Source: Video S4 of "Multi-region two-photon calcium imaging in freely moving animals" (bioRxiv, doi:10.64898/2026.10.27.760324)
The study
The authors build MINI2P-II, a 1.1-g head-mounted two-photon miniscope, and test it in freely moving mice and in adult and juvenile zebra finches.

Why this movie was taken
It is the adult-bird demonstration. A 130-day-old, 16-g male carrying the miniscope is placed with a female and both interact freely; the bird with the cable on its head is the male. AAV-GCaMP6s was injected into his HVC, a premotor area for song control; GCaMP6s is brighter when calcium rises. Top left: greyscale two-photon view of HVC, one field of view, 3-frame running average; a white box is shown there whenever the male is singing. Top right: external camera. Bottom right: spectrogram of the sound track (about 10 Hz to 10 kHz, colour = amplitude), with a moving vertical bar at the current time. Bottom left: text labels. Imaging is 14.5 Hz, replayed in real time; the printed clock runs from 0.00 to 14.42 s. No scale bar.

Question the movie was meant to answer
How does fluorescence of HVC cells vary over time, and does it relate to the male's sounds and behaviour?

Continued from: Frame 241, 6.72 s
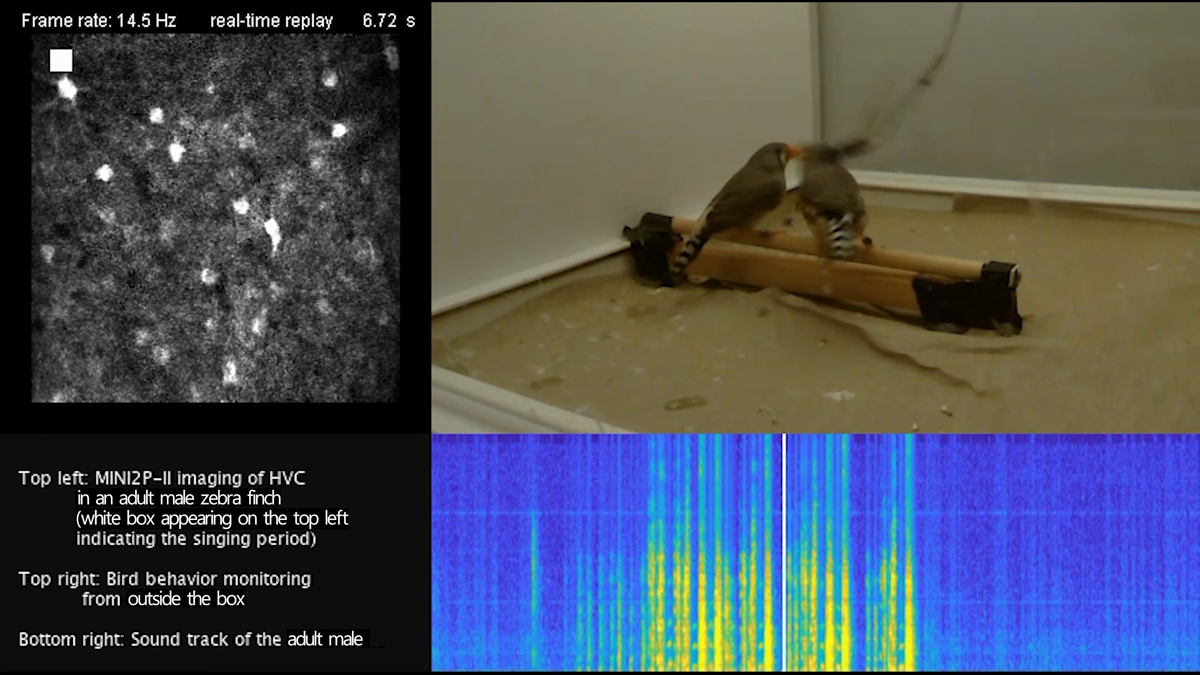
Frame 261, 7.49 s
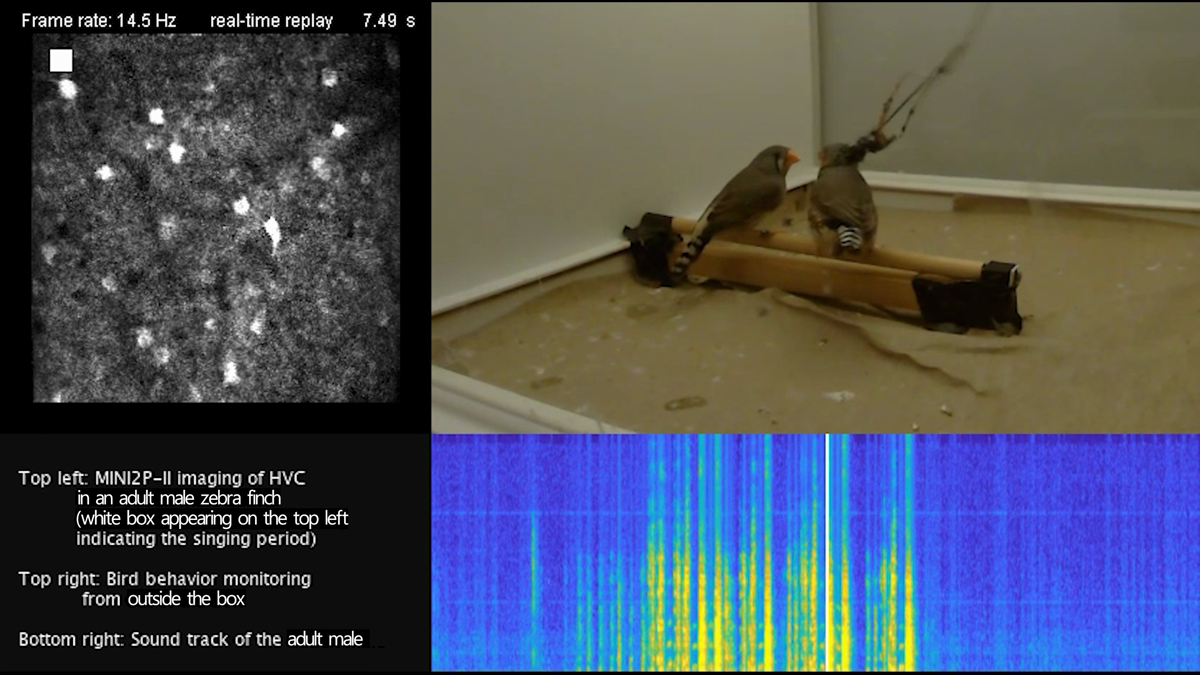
HVC re-engages as the male resumes dense song after the pause: the diffuse background, at its low near 6.7 s, climbs back to its song level by about 7.4 s. Riding on this, a set of cells rises together near 6.9-7.1 s, at the start of the new stretch. They include the edge cluster's lower and middle somata, a lower member of the trio, a soma near the top of the field and one of the lower pair. Most of these cells were strong during the introductory notes and several also rose weakly near 5.9 s, at the previous restart, so they appear linked to starting a motif. Their partial fall afterward fits brief bursts with GCaMP6s decay.

The two upper trio somata, their outward neighbour, the corner soma and the multipolar soma stay bright, probably through continued spiking, although saturation could hide changes. The soma below the multipolar neuron, which rose at the previous ending, is nearly lost by 7.42 s.

The soma beside the multipolar neuron dims and recovers. The male turns from the female back to upright during this time, so a transient focal shift may contribute, but it would have to pick out the same scattered cells as the earlier restart.

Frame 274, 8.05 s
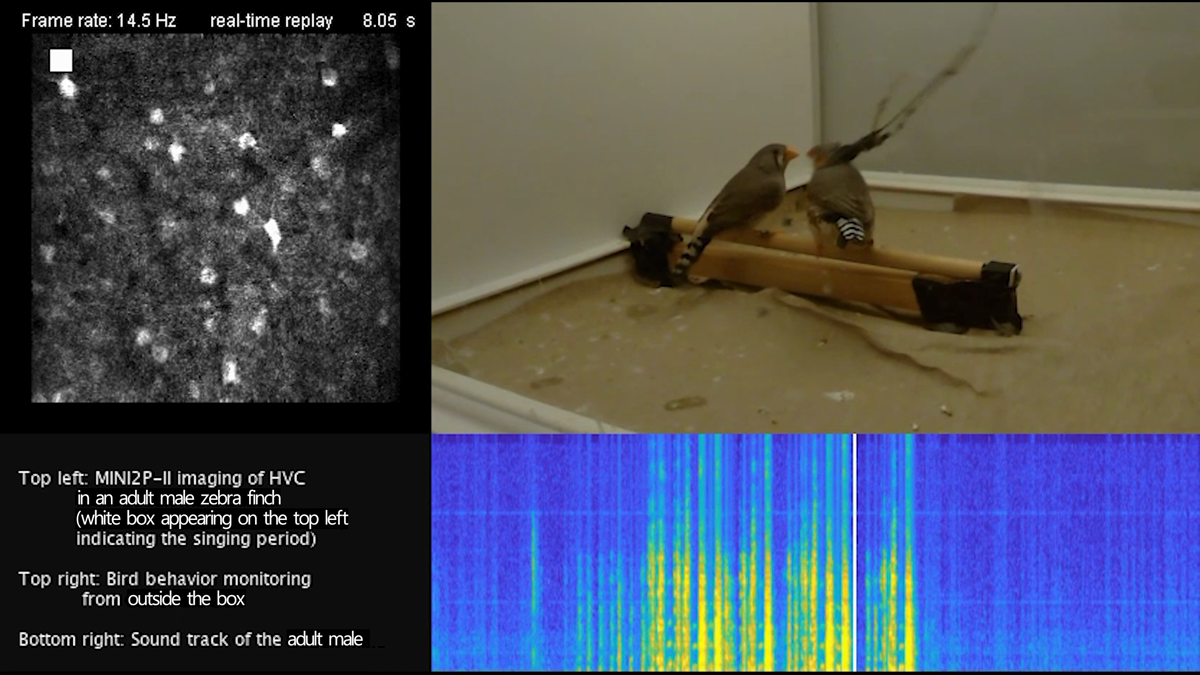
HVC repeats its phrase-ending pattern as the male completes a dense stretch of song and enters a brief gap. Two somata, one inward from the trio and one below the multipolar neuron, go from near background at 7.77 s to distinct by 7.91 s and keep strengthening. These are the same two cells that rose together near 6.6 s, at the previous ending, so the shared timing now has a repeat. Their ring shape fits GCaMP6s filling the cytoplasm but not the nucleus. A third, fainter ring beyond the multipolar neuron also returns. Just before, by 7.75 s, the edge soma that followed earlier loud syllables peaks again, after another loud syllable.

Meanwhile the diffuse background drops by about a sixth from 7.75 to 8.05 s, as it did at the earlier pause, and the trio's outward neighbour and topmost soma dim. Broad activity thus eases while a small group fires at the ending.

The male turns toward the female at about 7.8 s, so a focal shift could help. At the earlier ending, however, the same rings rose after a different head movement, a lift, and before he swung toward her, which favours song timing over posture.

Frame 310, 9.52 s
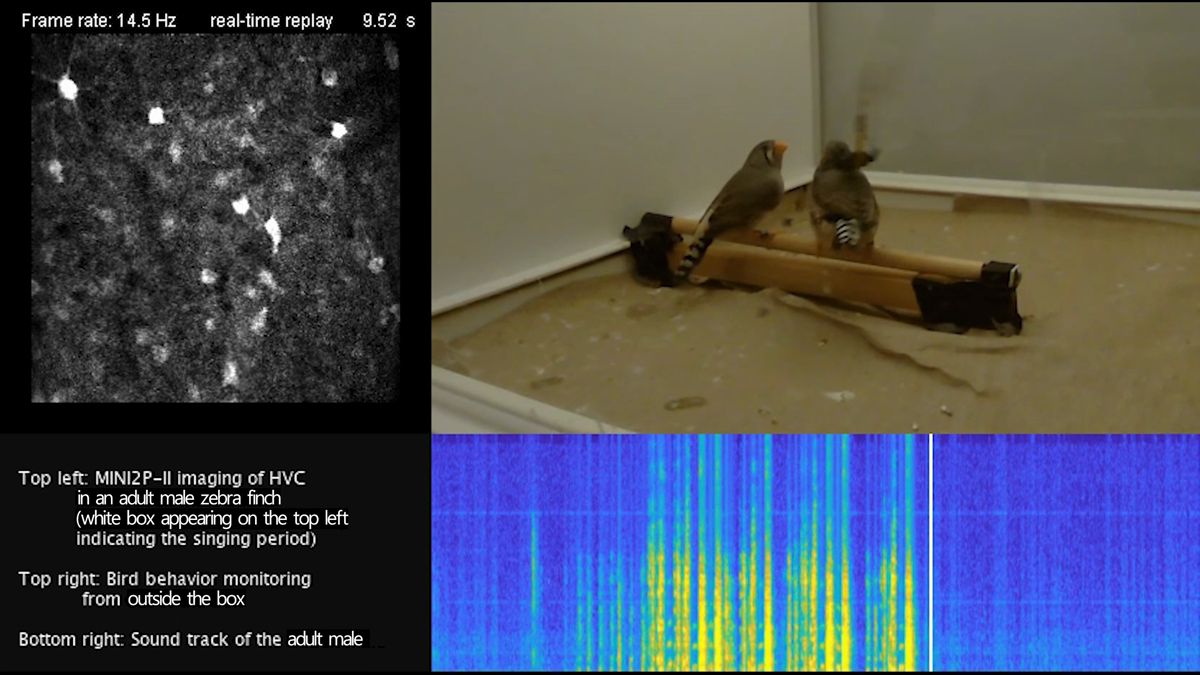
HVC runs through its restart and ending patterns once more, then stays partly active after song. Near 8.4-8.6 s, as the final phrase begins, the lower edge-cluster soma, a soma near the top of the field and several introductory-note cells rise together, as at the restart near 7.0 s. The diffuse background recovers with the sound. Near the phrase ending, two ring-shaped somata, one below the multipolar neuron and one inward from the trio, rise from about 9.1 s and peak near 9.3-9.4 s, their third ending in a row. This repetition makes song timing a better explanation than posture alone, although the male again faces the female.

The sound stops by about 9.15 s, and the white box is gone by 9.17 s. The background then falls by about a quarter by 9.52 s, and the lower edge-cluster soma loses about half its signal, as expected of calcium clearing.

Other cells brighten in this silence. The corner soma strengthens from about 9.2 s, and an edge soma that was active in the introductory notes returns from about 9.3 s, while the male's head is still. The topmost trio soma brightens sharply by 9.45 s, as a quick head turn starts, so a focal shift may add to the later part.

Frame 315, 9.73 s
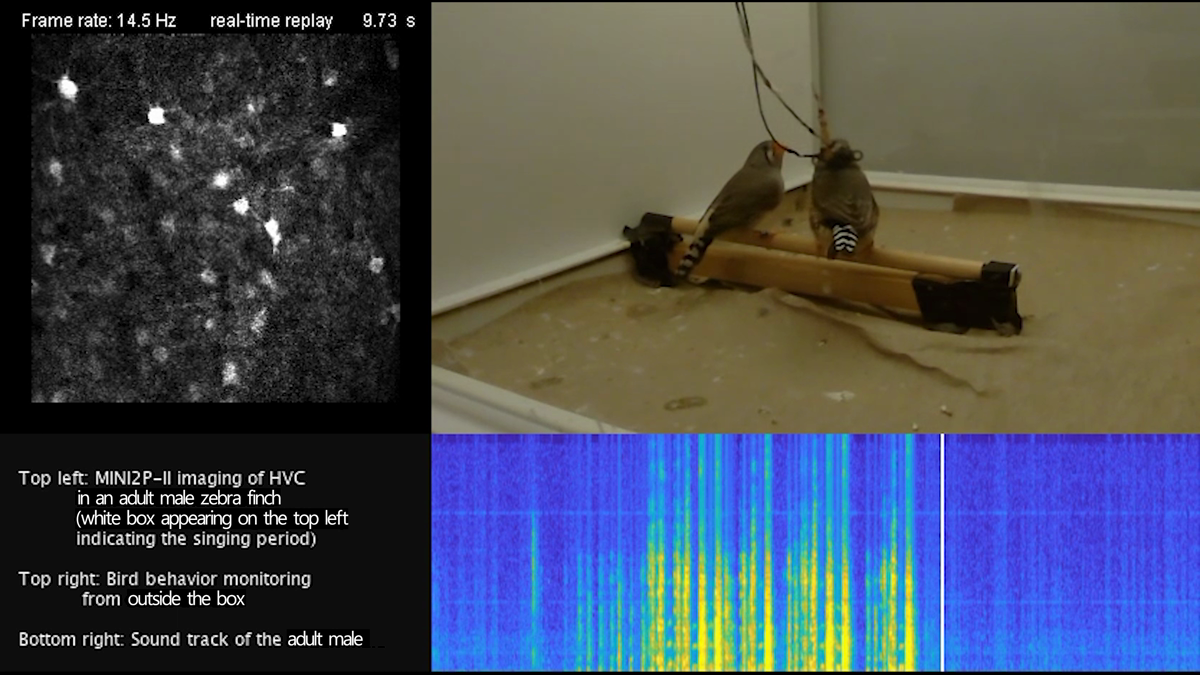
HVC produces a new calcium rise in the silence after song, which leftover GCaMP6s decay cannot explain. A soma next to the two bright somata near the centre of the field starts to emerge at about 9.45 s, is visible at 9.52 s, clear by 9.59 s and bright by 9.73 s. With the running average, this stepwise climb fits a burst beginning around 9.4-9.5 s, about 0.3 s after the last sound. The cell showed no comparable rise during song, so it is a candidate for activity specific to the end of a bout. A short, thin process nearby also becomes clearer, though it cannot be assigned to that cell.

The first part of the rise overlaps the male's head turn, but the soma keeps brightening after he stops at about 9.59 s, its neighbours hold position, and the diffuse background is falling. This favours spiking over a focal shift. The corner soma stays bright, but its radiating processes fade as he settles, consistent with a focus contribution there.

In other work, some RA-projecting HVC neurons fire before and after song but not during it (PMC6592689). Movement or social input could also drive this one cell.

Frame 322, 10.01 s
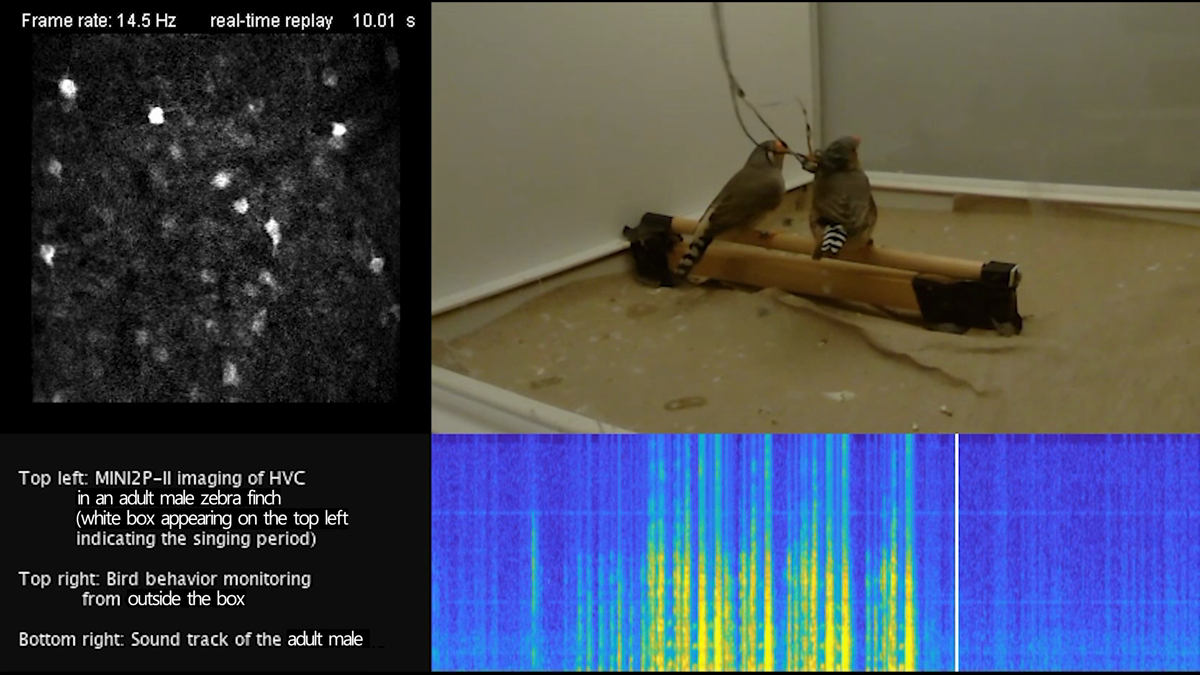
HVC reactivates another neuron in the silence after song, again without new sound to account for it. A soma at the edge of the field, well away from the central group, is faint at 9.69 s, then bright by 9.87 s with a short process visible, and still bright at 10.01 s. A step this fast, near the limit set by the running average, fits a burst at about 9.7-9.8 s, with slow GCaMP6s decay or further spiking holding the signal up. This cell is not new: it rose repeatedly during song, soon after the loud syllables, so one neuron can take part in song and fire again afterward, as many RA-projecting HVC neurons do in other work (PMC6592689). Its class here is unknown.

The male stays nearly still until about 9.87 s, and only then swings his head away from the female, so the rise precedes the turn. This favours spiking over a focal shift, and movement cannot have triggered it, though activity preparing the turn could have.

Meanwhile its bright central neighbours dim modestly as the whole background falls. The topmost trio and corner somata remain bright. Post-song activity is therefore sparse and staggered, not a shared rebound.

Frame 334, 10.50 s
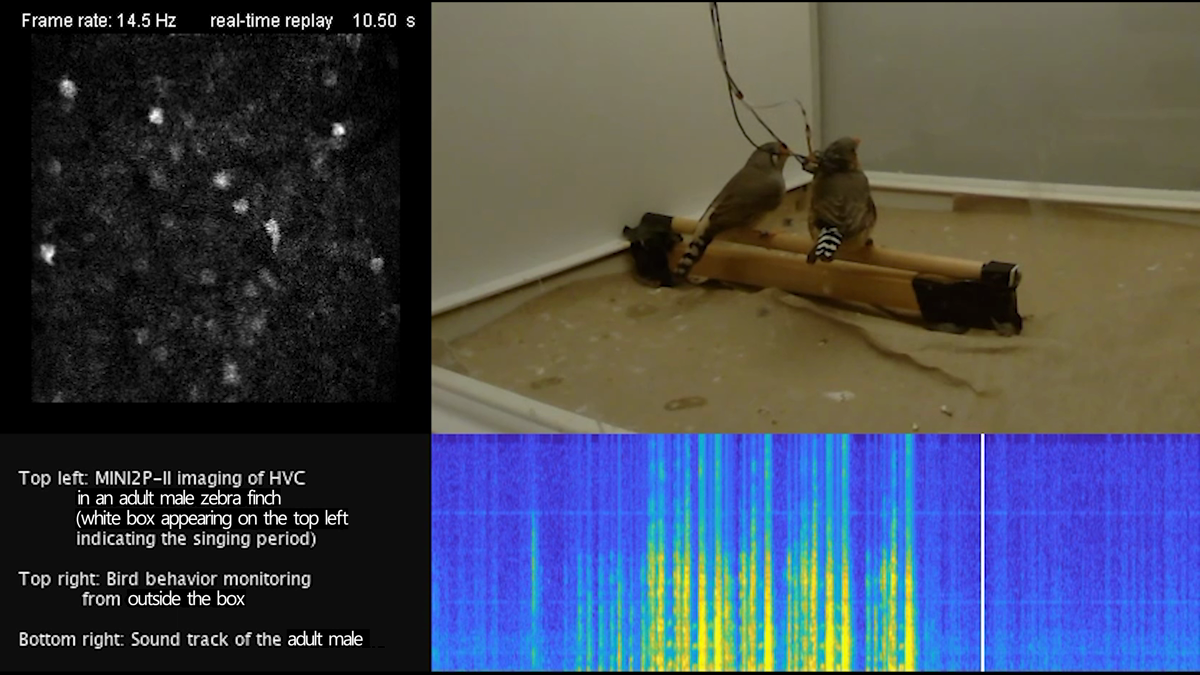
HVC now winds down: no new neuron clearly becomes active, and the cells recruited after song lose signal at different rates. The bright somata near the centre of the field dim by 10.50 s, as does the soma on the edge nearest them, while the process-bearing soma that rose at about 9.8 s holds most of its brightness. GCaMP6s clearing after the recent bursts, with little new firing, would explain this. Continued spiking or a larger starting calcium load could keep the slower cells bright.

One of the brightest somata, inward from the corner soma, changes little until about 10.36 s and then dims visibly by 10.50 s. Display saturation may have hidden an earlier decline. That last, broader dimming also accompanies a small shift of the male's body and tail, so slight motion or defocus may add to it.

The male otherwise stays perched beside the female, his head almost still, without singing. Her continued presence alone is therefore not visibly recruiting more of these cells.

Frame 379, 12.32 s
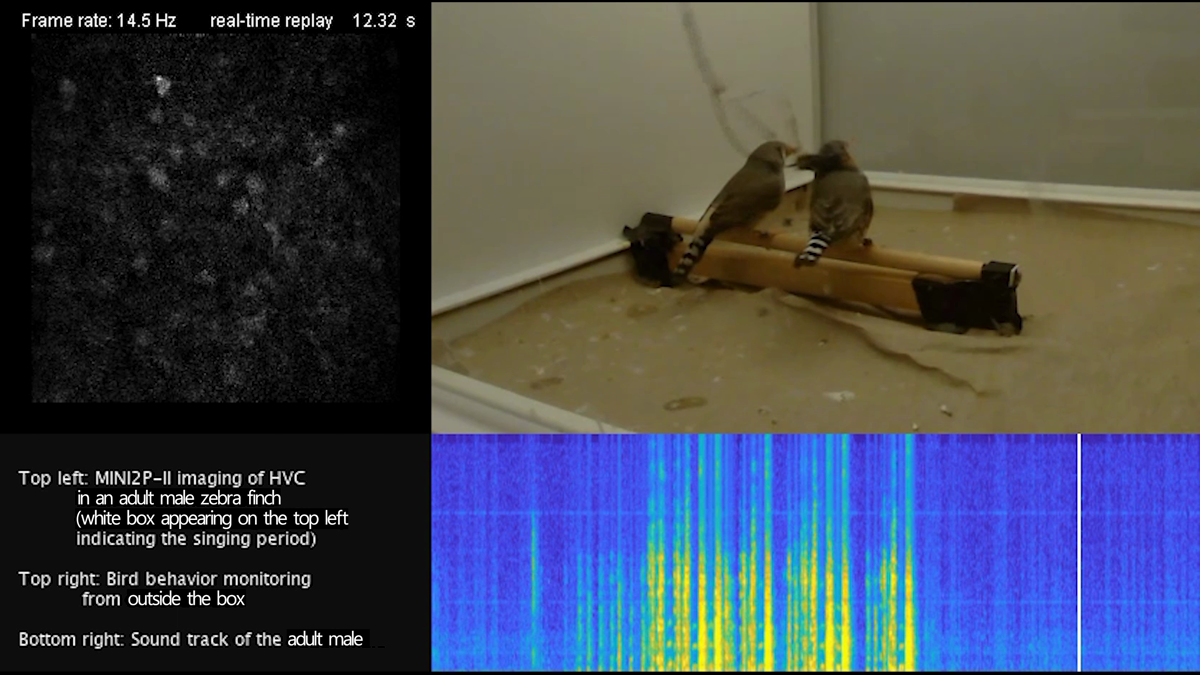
HVC returns most of the way toward its pre-song state about 3 s after singing, with rare new calcium events on top. The corner, central and opposite-edge somata fade progressively from 10.50 to 11.69 s and are faint by 12.32 s. This gradual, unequal loss in silence fits sustained firing ending and GCaMP6s slowly decaying.

One soma at the field margin, just outward from the bright soma inward from the corner cell, instead appears by 10.78 s, nearly vanishes by 11.69 s, then is bright again at 11.97 s. The intervening fade occurs while the male holds much the same posture, as expected of calcium clearance, and the second rise suggests renewed spiking. Both rises accompany head-posture changes, however, so movement-related activity or a focal shift remains possible. Another soma nearer the centre strengthens modestly by 11.69 s, before the later turn, which favours spiking there.

With no song, these sparse events show that individual HVC cells can become active without recruiting the population.

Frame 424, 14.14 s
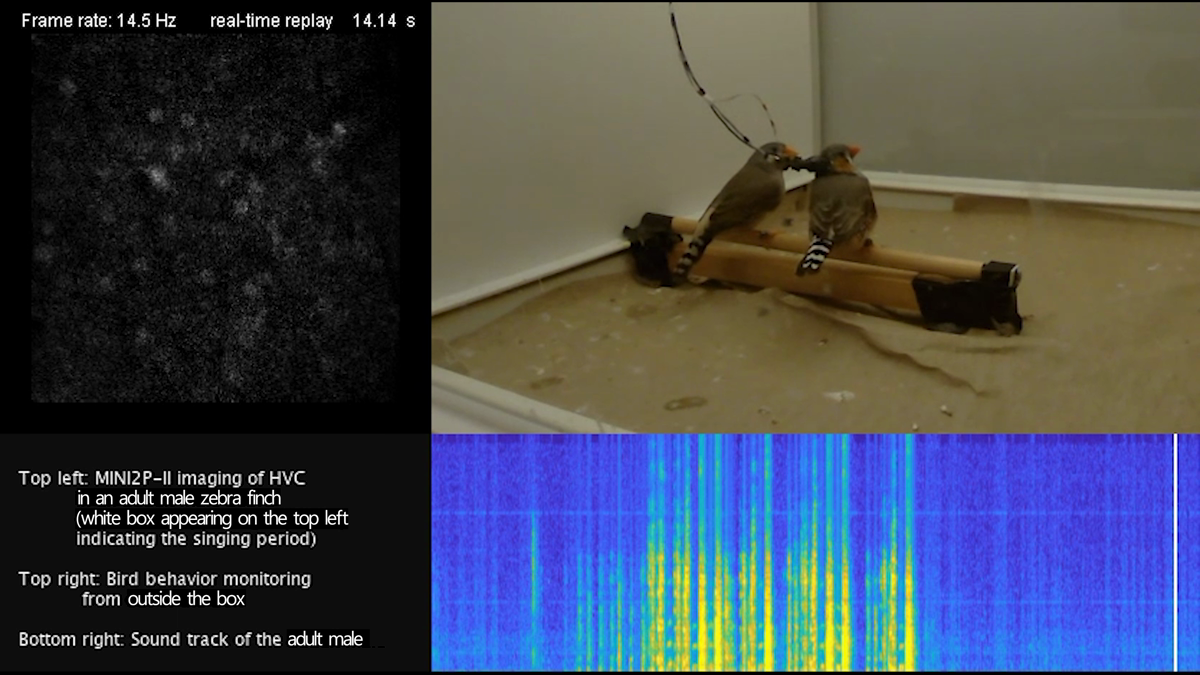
HVC is back near its pre-song state, with no group of cells recruited together in this silence and the diffuse background at its resting level. The field-margin soma that brightened again at 11.97 s dims by 12.60 s, is barely visible by 12.88 s and is lost by 13.23 s. It fades while the male holds much the same posture and other somata keep their positions, so calcium clearing after a brief burst explains it better than a focal shift.

One soma farther into the field instead strengthens modestly by 13.23 s and stays the clearest cell to the end, perhaps through sporadic spiking. Its rise precedes the male's head turn away from the female, visible by 13.51 s, and that turn brings no shared rise.

No white box or strong sound appears, and the female remains beside him. In this bout, widespread recruitment therefore accompanies singing and its approach, while individual cells can also be active in silence. The head movements of the last 3 s leave the background flat, so movement alone is a poor explanation for its fourfold rise during song.

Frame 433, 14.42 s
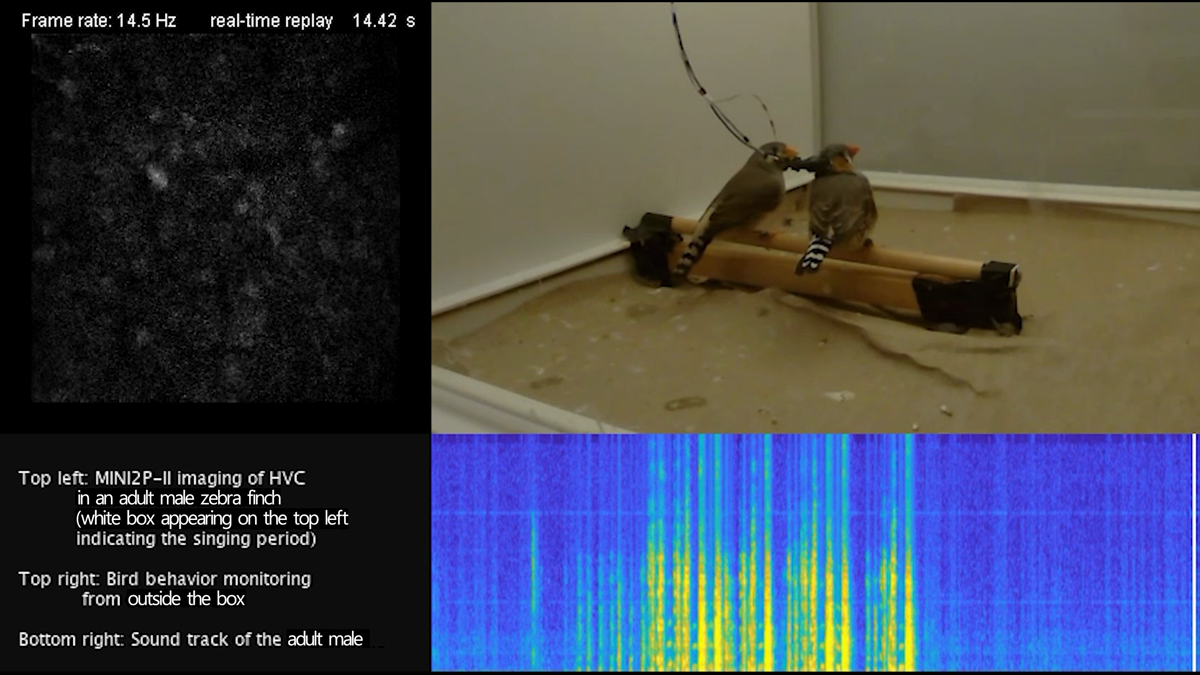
HVC ends the movie in its sparse, near-baseline state: no group of cells is recruited, and there is no white box or strong sound. The soma that had strengthened in silence remains the clearest cell to 14.42 s, and the fainter somata hold their positions. Its contrast is about twice what it was before song, so strong GCaMP6s expression alone does not explain it. Occasional spiking may be keeping its calcium up, or the plane may have settled slightly closer to it.

Two small somata nearby lose some contrast, while a short elongated structure farther into the field becomes slightly clearer by 14.42 s. It may be a process with rising calcium, but these opposite, weak changes could equally come from a small focal shift, even though the male holds almost still beside the female. Neither is firm evidence of a new burst.

Some 5 s after song, her closeness alone therefore still recruits no shared response among these cells. The few motif repeats within this bout suggest that some cells keep a fixed place in the song; confirming it would need many more repeats, aligned to sound.

